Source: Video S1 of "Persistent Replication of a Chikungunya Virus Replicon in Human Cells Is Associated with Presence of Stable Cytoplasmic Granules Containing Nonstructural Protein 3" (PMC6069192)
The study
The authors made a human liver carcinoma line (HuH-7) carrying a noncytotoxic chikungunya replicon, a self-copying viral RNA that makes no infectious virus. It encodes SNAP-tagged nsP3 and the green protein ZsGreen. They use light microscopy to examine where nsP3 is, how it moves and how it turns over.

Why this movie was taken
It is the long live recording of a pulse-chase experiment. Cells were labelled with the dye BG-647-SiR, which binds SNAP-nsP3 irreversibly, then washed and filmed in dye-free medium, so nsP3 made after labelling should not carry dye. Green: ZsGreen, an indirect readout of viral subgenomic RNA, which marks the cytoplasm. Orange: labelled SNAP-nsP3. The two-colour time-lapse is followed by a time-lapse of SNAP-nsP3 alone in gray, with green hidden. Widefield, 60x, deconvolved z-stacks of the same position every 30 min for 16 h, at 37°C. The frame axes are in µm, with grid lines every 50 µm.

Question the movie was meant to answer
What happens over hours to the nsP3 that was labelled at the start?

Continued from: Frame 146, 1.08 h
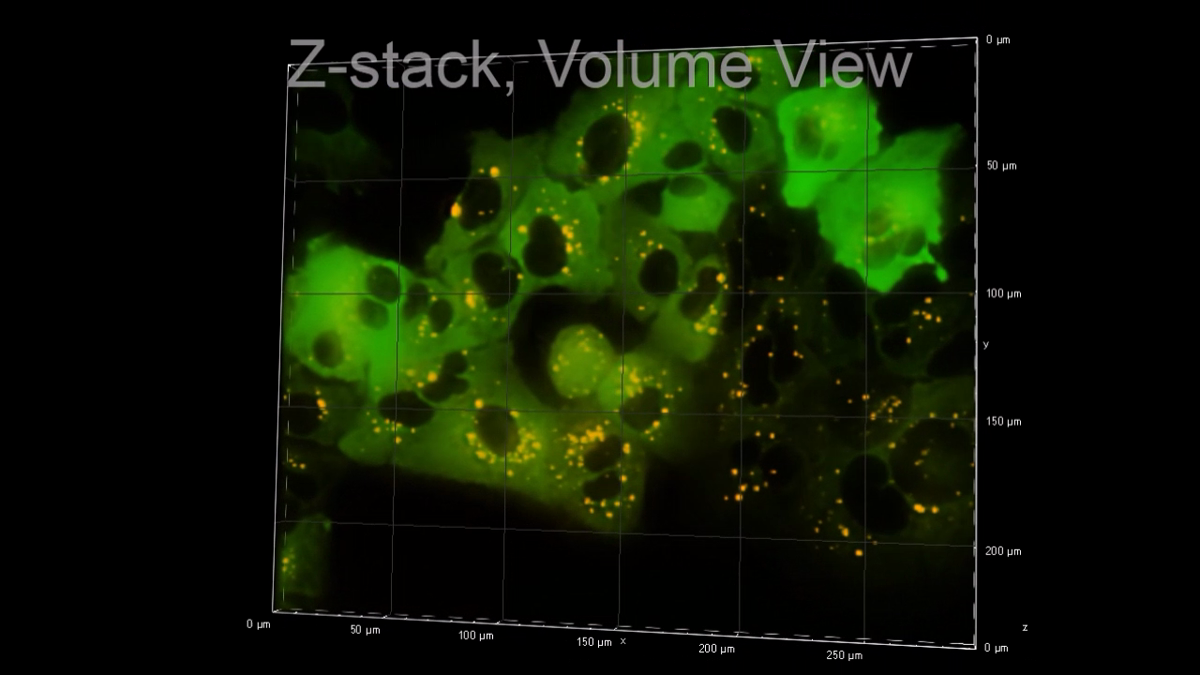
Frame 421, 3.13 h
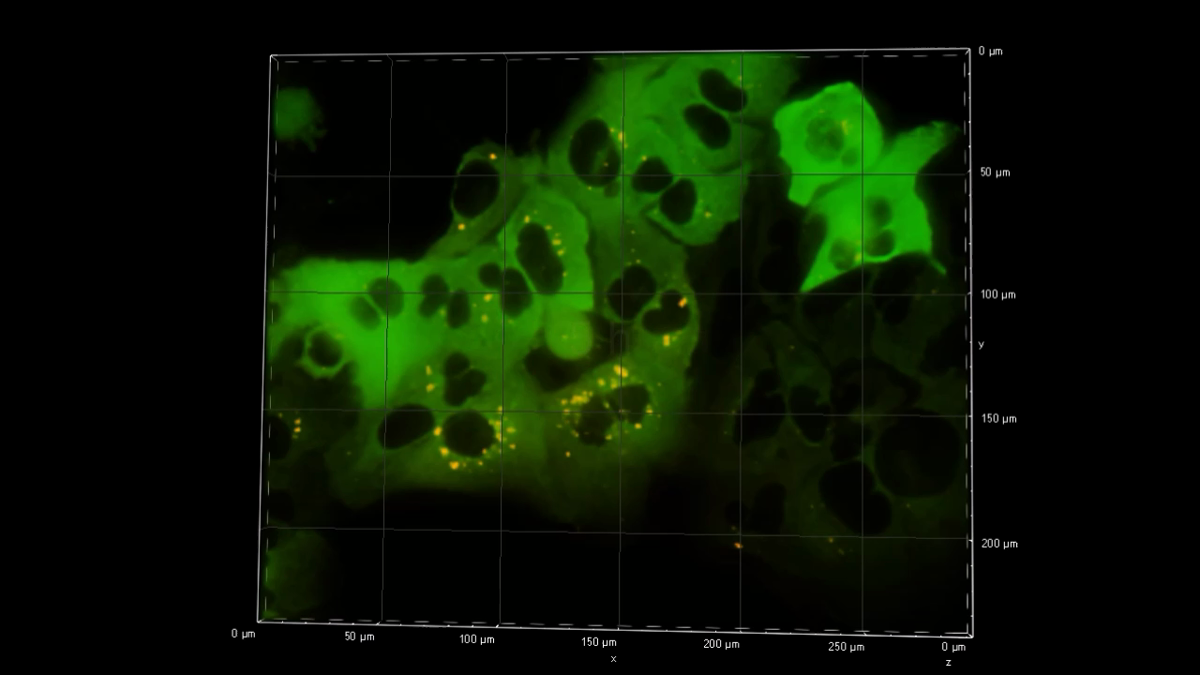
Labelled nsP3 is disappearing from granules, but much faster in some cells than in others. By the movie's own clock the chase reaches about 5 h. The low-ZsGreen cells thin out progressively from the first hour and are nearly empty by 4-5 h, having lost at least four fifths of their distinct granules, although their nuclei stay visible. ZsGreen-positive neighbours at the colony centre keep more than half of theirs in sparser perinuclear clusters. Bleaching should not be so selective under shared illumination, though focus could contribute. The hazy label between granules falls too while ZsGreen there holds fairly steady, so the cohort is not visibly spreading into the cytosol. Degradation is favoured, but exchange of old for unlabelled nsP3 followed by loss is possible, and fewer labelled granules need not mean fewer granules.

Most cells hold their ZsGreen, so its level does not track the old nsP3.

The rounded cell shrinks, shifts across its gap and loses most distinct granules, yet it keeps a labelled haze for hours while haze elsewhere fades, probably nsP3 released or blurred within a thick body. After hours without daughters, ordinary mitosis now looks unlikely; mitotic arrest, detachment or death fits better. Neighbours spread into part of the space it left.

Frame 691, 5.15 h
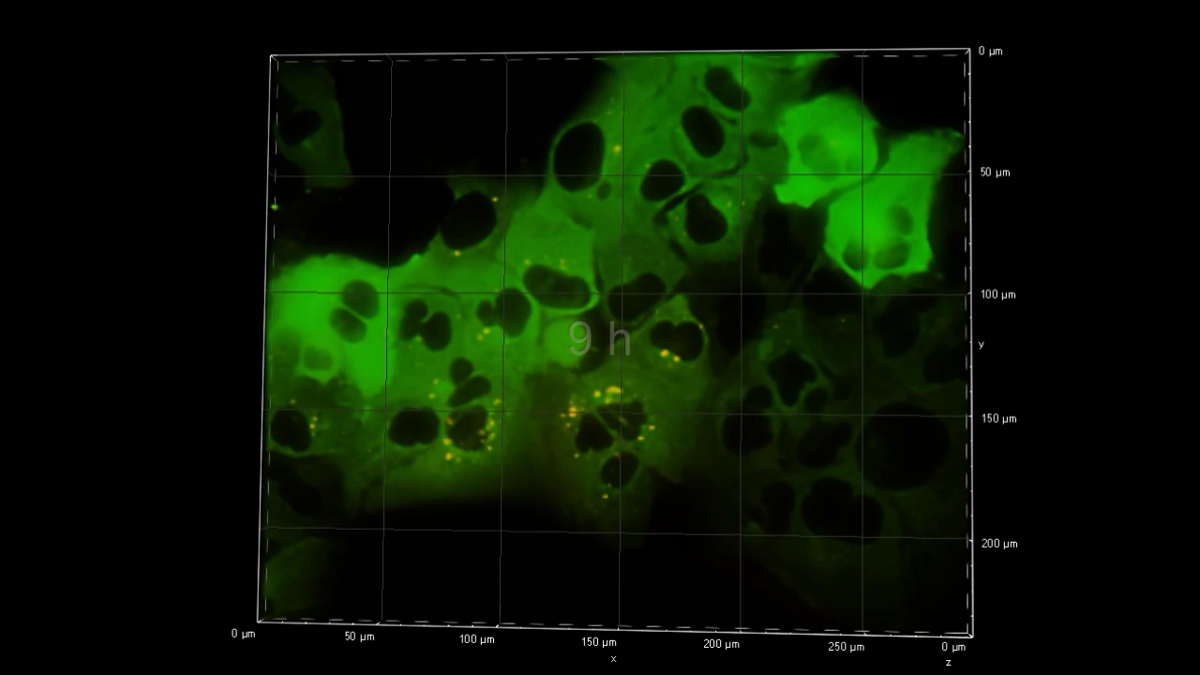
Labelled nsP3 is now being lost slowly from a long-lived remainder, unlike the early emptying of the low-ZsGreen cells. By the movie's clock the chase reaches about 9 h, yet two perinuclear clusters in ZsGreen-positive cells stay discrete, losing only about a quarter of their label. Since any nsP3 made since labelling is dark, these granules must retain old molecules. Free exchange with a large cytosolic pool should have diluted them, so slow exchange and protection from degradation probably explain their persistence; exchange among neighbouring granules remains possible. Other cells still lose label: the oval-nucleus cell beside the rounded body keeps only a few weak granules.

Retained granules are not fixed in place. Around one bilobed nucleus they shift from its side to beneath it while the cell reshapes, perhaps carried by cytoplasmic and nuclear movement rather than motors.

The rounded body forms no daughters. It stays as bright in ZsGreen as before while its nsP3 haze fades, so it has not leaked its cytoplasm and the haze is being lost inside a still-closed cell; arrest or slow death both fit. The low-ZsGreen cells as a group neither gain ZsGreen nor regain labelled granules, although one of them brightens locally.

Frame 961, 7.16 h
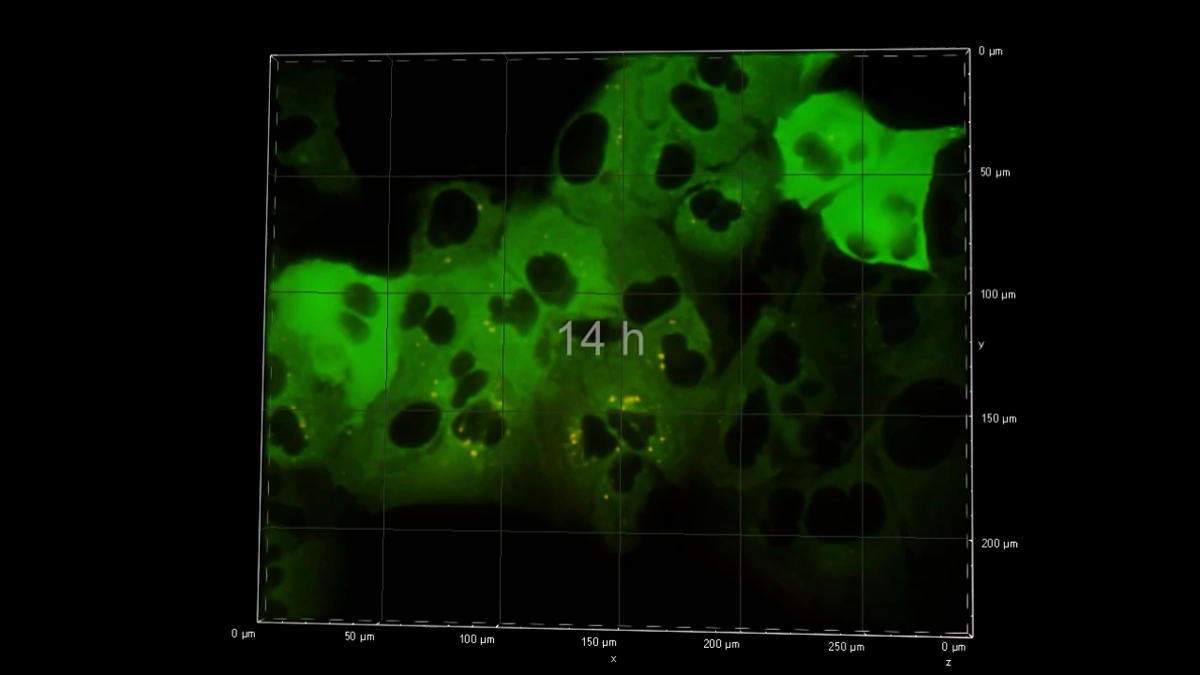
By 14 h on the movie's clock, the oldest nsP3 survives in a few perinuclear granules, and even these are slowly losing label. The clusters around the lobed nuclei remain discrete, but the one nearer the brightest colony margin becomes sparser and its granules smaller. No diffuse label builds up, so gradual degradation or slow exchange with dark, newer nsP3 probably sets this pace. Lasting label shows retained molecules; it does not show active replication.

The cells move around these assemblies. Beside the bilobed nucleus, two bright granules stay nearly in place while the nucleus turns and slides past, supporting nuclear movement over directed granule transport.

ZsGreen stays high, and the brightest pair bleb or ruffle while remaining in contact, so the reporter persists as old nsP3 dwindles. Another cell's nucleus becomes deeply lobed without dividing.

The rounded body breaks up between about 10 and 11 h. ZsGreen-containing fragments appear at its edge, and by 11 h it has gone from its place, leaving a ragged gap, while a faint round ZsGreen-bright disc lies over the adjoining cell's nucleus for that one acquisition. It has probably died and fragmented or floated off, or parts may have been taken up by the neighbour. No daughters appeared, and neighbours spread into the gap.

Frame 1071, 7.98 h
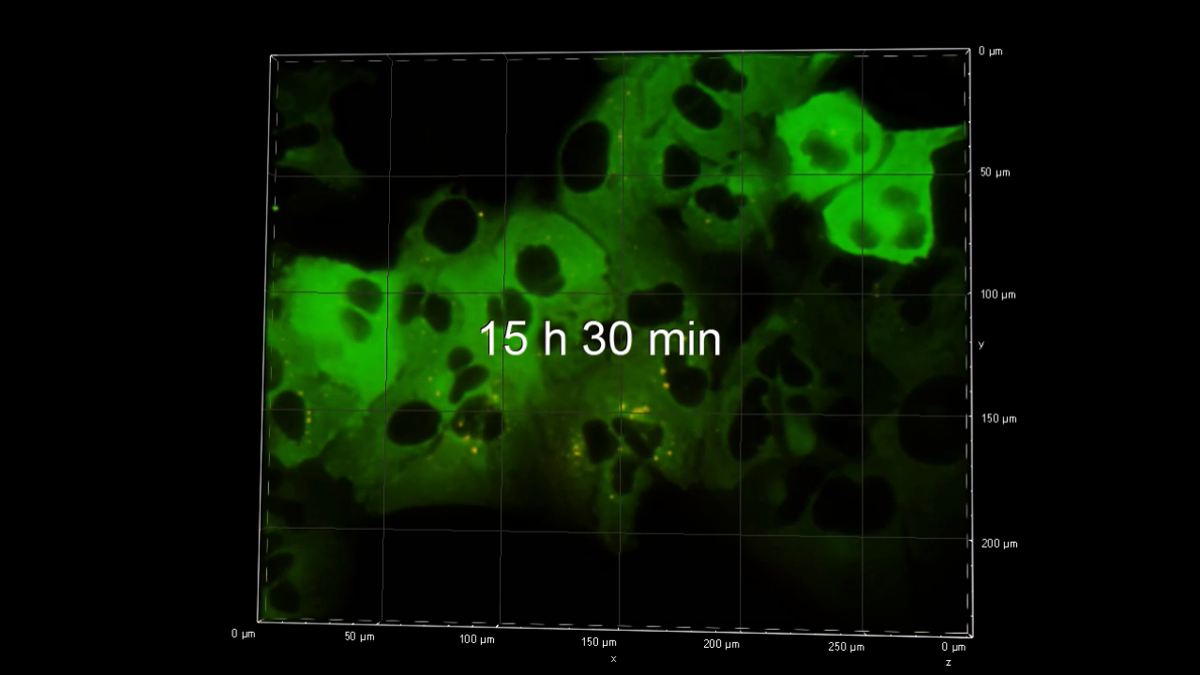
By 15.5 h the last labelled nsP3 is still held in perinuclear granules, with little further loss over these 90 min. The clusters around the lobed nuclei remain, and the cell at the colony edge keeps its granules beside its nucleus. Above the triple nucleus, a row of packed granules tilts as a unit and keeps its spacing from the separate granule beside it, so this is reorientation with the nucleus rather than clear fusion; widefield resolution cannot separate the row's members. With no visible diffuse rise, the remainder probably exchanges slowly with newer, dark nsP3 and turns over slowly, whereas the low-ZsGreen cells lost their labelled cohort within hours.

The granules are also carried by their cell. Beside the bilobed nucleus, the two bright granules that had held their place now travel with it, though less far. Shared cytoplasmic flow probably moves both.

ZsGreen stays high as cells remodel: the brightest pair rounds at its contact and the groove between the two cells widens, and the lobed nucleus nearby changes shape without dividing.

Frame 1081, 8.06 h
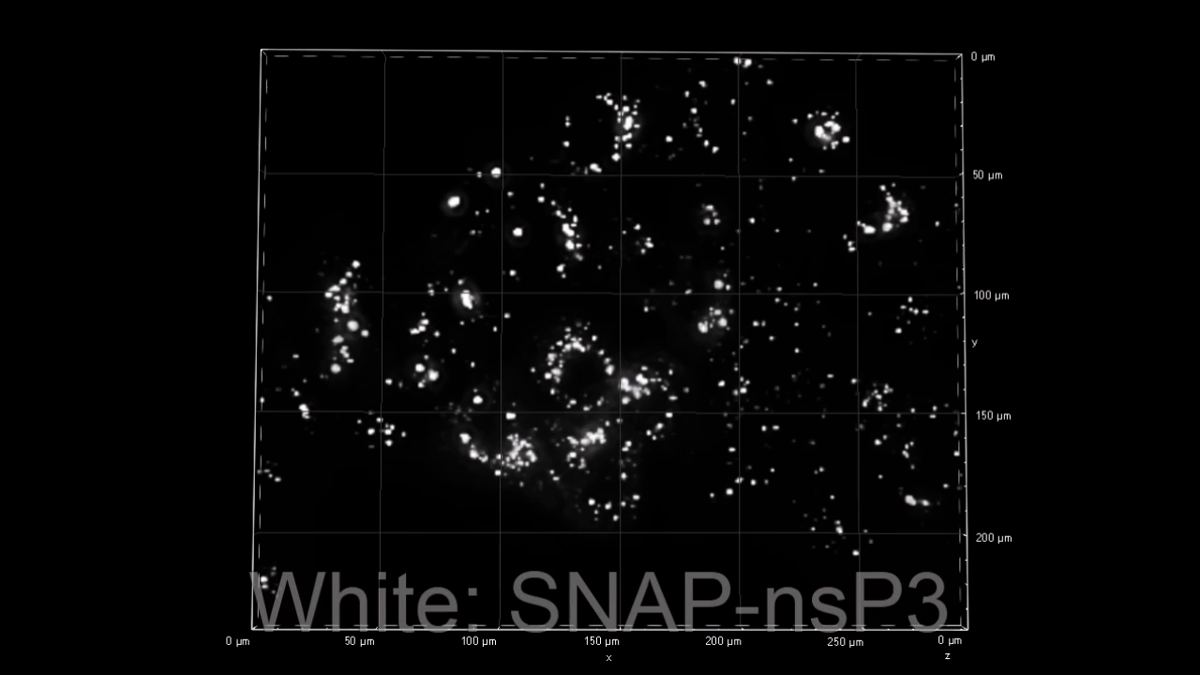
The cells have not made or regained labelled nsP3. The movie has restarted at the beginning of the chase with ZsGreen hidden, so the many granules are the original cohort before its decline. The cell that later rounds again wears a ring of granules around its empty nuclear space, which confirms the early time.

Without ZsGreen over them, the cells at the positions of the strongest expressers prove to hold dense granule clusters, some with large, bright bodies. High ZsGreen therefore goes with large, clustered granules here, not with few granules.

The low-ZsGreen cells instead hold small granules scattered through their cytoplasm. These are the cells that lost label within hours, so small, dispersed granules may exchange or degrade nsP3 faster than large, clustered ones. In HuH-7 cells newly transfected with a related SNAP-nsP3 replicon, small nsP3 granules lay beside double-stranded RNA, probably at the plasma membrane, whereas after an 18 h chase nsP3 was concentrated in large clusters (PMC5515888). Whether the scattered granules here are such replication sites is a guess. A faint haze surrounds the largest clusters, through blur or a dim diffuse pool.

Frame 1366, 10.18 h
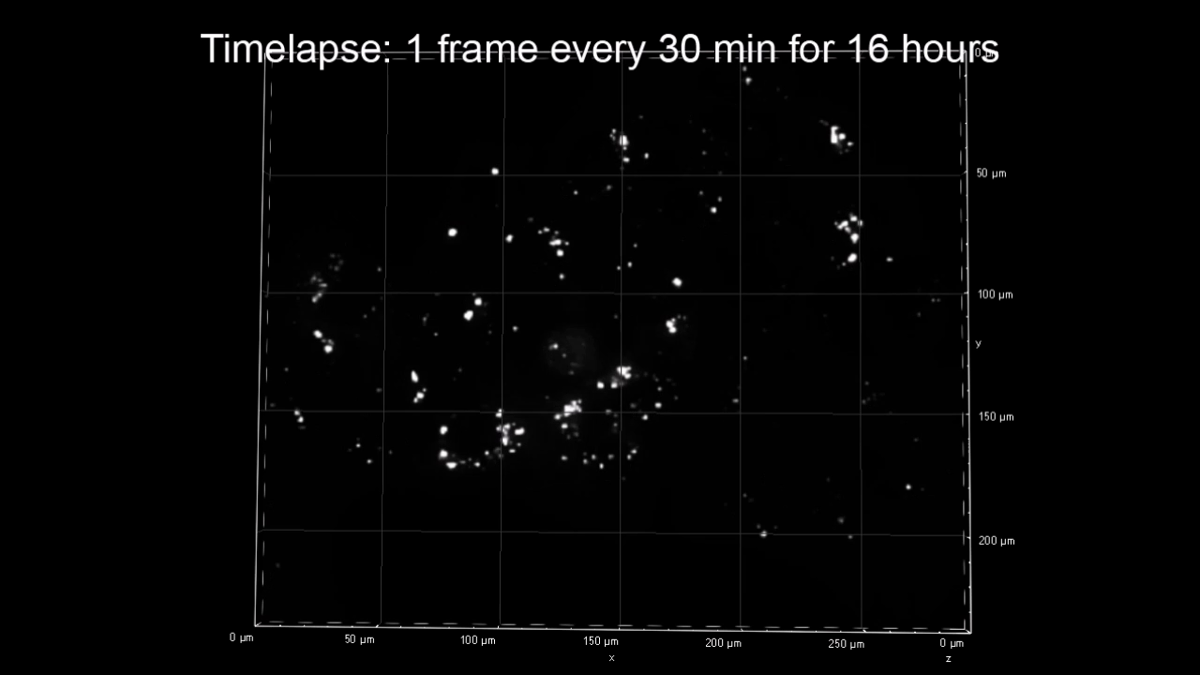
The labelled nsP3 is again lost early in the chase, first from the small scattered granules. After the stack is turned back to face-on, the time-lapse runs to about 3 h, and the low-ZsGreen cells go from many specks to a few isolated ones, keeping only about a tenth to a sixth of their granule signal. The brightest ZsGreen cells and the central clusters keep about half. Compact clusters and large bodies do not visibly grow as the specks vanish, which argues against the small granules simply merging into them.

A display threshold hides dim granules first, but it does not explain the contrast: bright granules in the low-ZsGreen cells also fade, while equally bright ones in the central clusters last. Size is not the whole story either, because the column of large granules in the ZsGreen-bright cell near the field's edge falls to about a quarter, so turnover seems to differ from cell to cell.

Surviving granules also rearrange. One bright clump resolves into two bodies that move apart, through fission or separation of touching granules. The rounding cell loses its granule ring and keeps only a few distinct granules in a haze that hardly changes, even over the former nucleus; that fits partial dispersal, or defocus in a thicker cell.

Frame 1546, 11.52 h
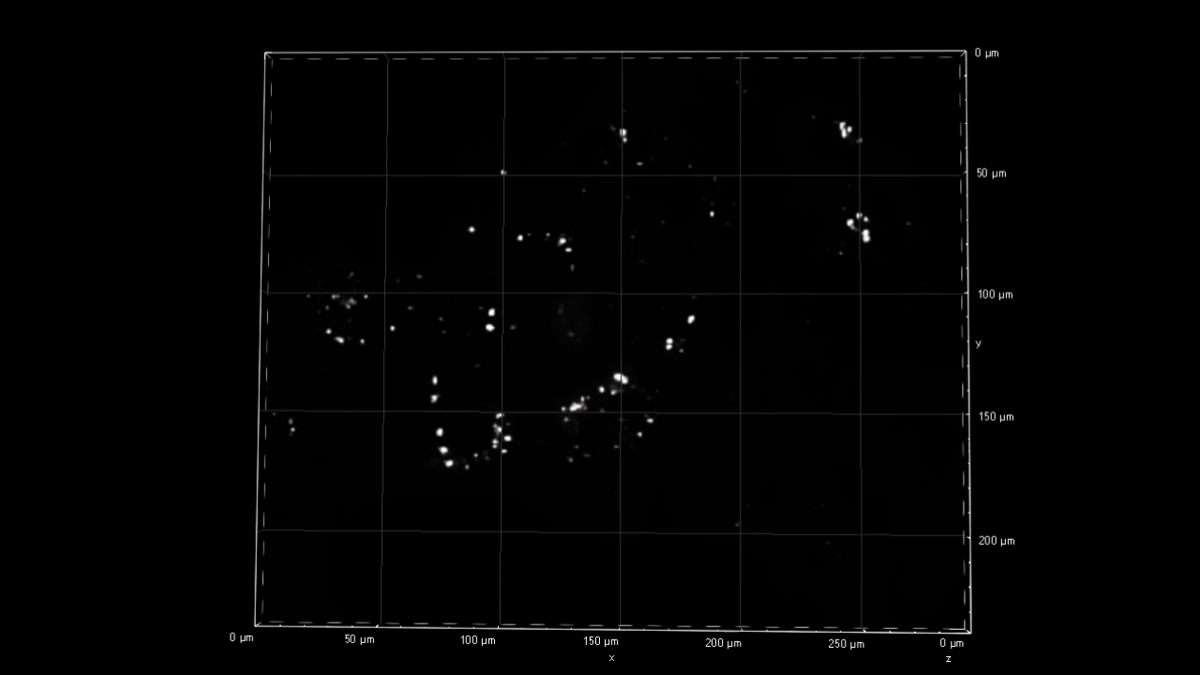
Labelled nsP3 keeps thinning, and what remains is increasingly confined to a few large or clustered granules. The low-ZsGreen cells lose nearly all their last specks. Around one large perinuclear ring, many small granules fade while the big clusters along its border stay bright. Several isolated bright bodies also dim, so large size alone does not protect the label. Gradual degradation or exchange with dark, newer nsP3 fits, without a visible diffuse rise; bleaching and display threshold may exaggerate the loss of dim granules.

The survivors are rearranged as their cells reshape. In one cell a bright granule moves steadily toward a clump that opens into two bodies; in another, the granules draw into a tighter ring. They stay separate, so this is closer packing rather than clear fusion, probably driven by cytoplasmic or nuclear movement.

The rounded cell's haze, steady earlier in the chase, now falls to about a third, and the few distinct granules inside it fade too.

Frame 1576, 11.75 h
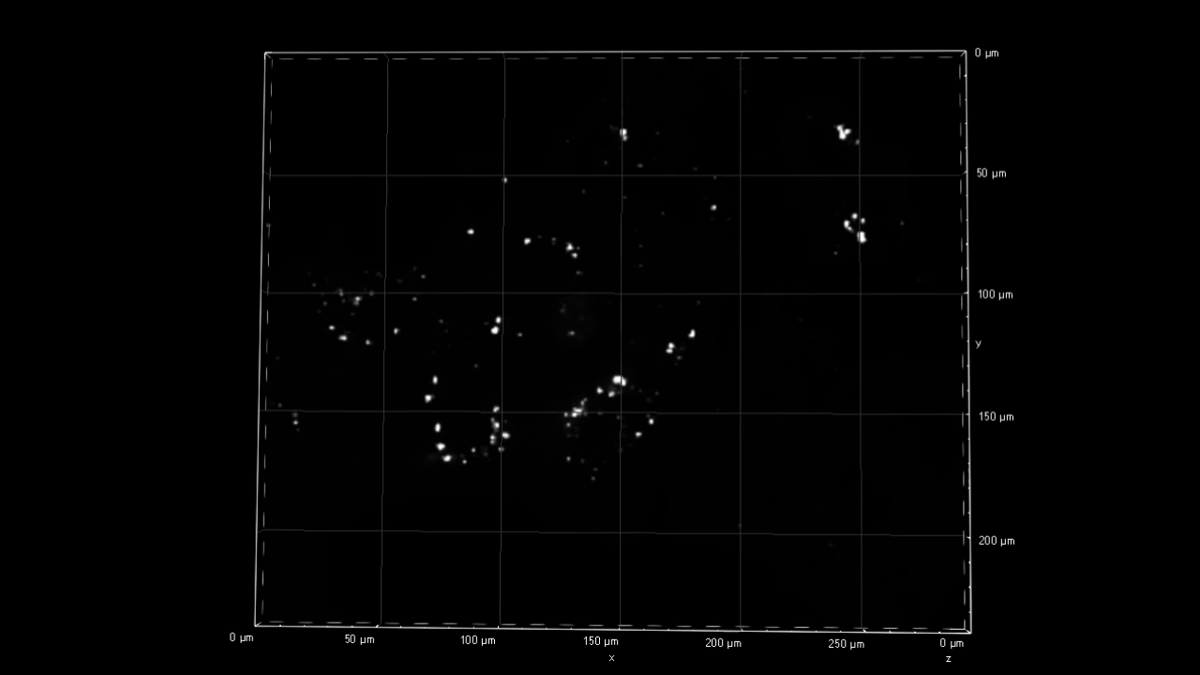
The old nsP3 is now mostly being repositioned rather than visibly lost, within what is probably one 30 min step. The bright clusters and ring survive with similar label, and no diffuse pool appears, consistent with slow exchange and turnover in this remainder.

Neighbouring granules move by different amounts. One bright granule travels about 6 µm closer to the two-body clump, while that clump shifts only about 2 µm. Elsewhere, two large granules close from roughly 6-7 to 4-5 µm apart without visibly fusing. Whole-cell drift cannot explain such unequal steps; local cytoplasmic flow, nuclear movement or intermittent motor transport could, and half-hour sampling would miss brief runs.

A few dim specks become clearer in the scattered cluster and around the large ring. As dark new nsP3 cannot gain label during the chase, they probably moved into focus or separated. The rounded cell also still holds one distinct granule, so the fading I reported there may partly have been focus.

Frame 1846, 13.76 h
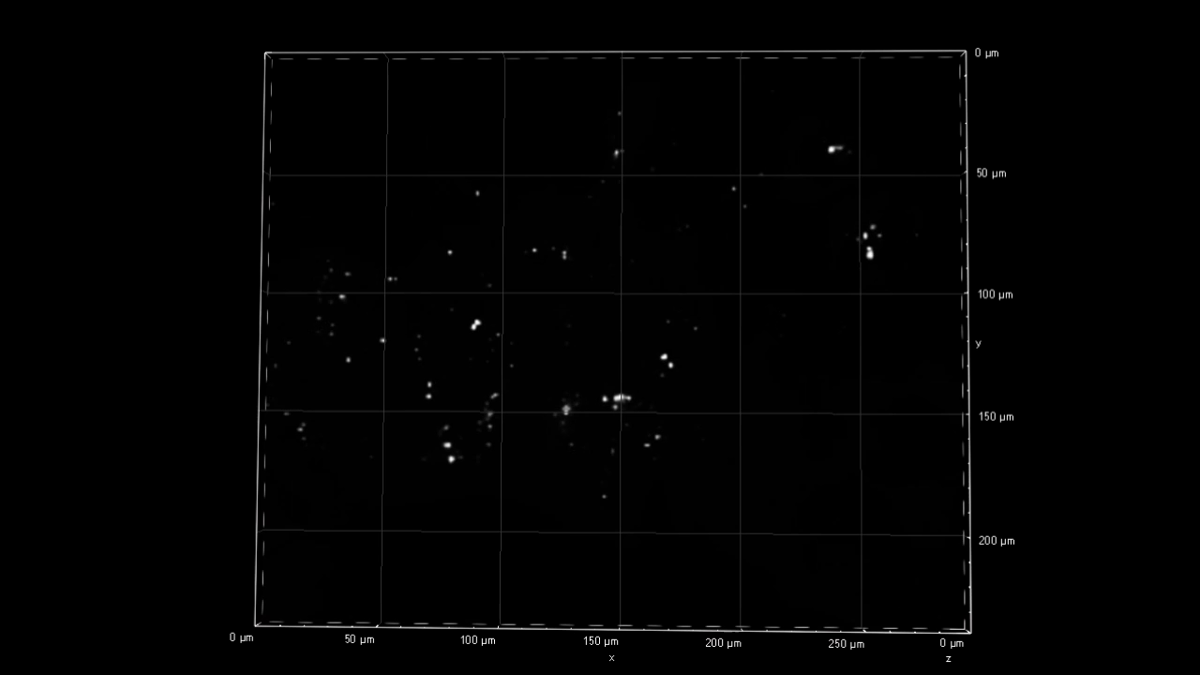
Labelled nsP3 keeps draining from the granules over about 4.5 h more of chase, and loss now reaches the large assemblies too: the clusters in the two brightest ZsGreen cells lose about a quarter to a half of their label. The ring of granules around the probable nucleus breaks down to a few bright bodies, and the scattered cluster thins, so the larger clusters are slower to lose label rather than exempt. No diffuse pool builds up, which still fits degradation or slow exchange with dark, newer nsP3; bleaching may contribute.

The rounded cell's distinct granule disappears early and its haze later, gone by about 11 h of chase, again favouring death or detachment.

Surviving granules still move and reorganise. Two large ones close steadily from about 11 to 4-5 µm while swinging around each other, yet stay separate. Shared cytoplasmic flow or nuclear rotation explains this better than independent transport, and proximity alone does not make them fuse. Elsewhere, granules pack into a row that may include fused bodies. An isolated granule gains a companion, through splitting or a change of focus, and the two drift apart.

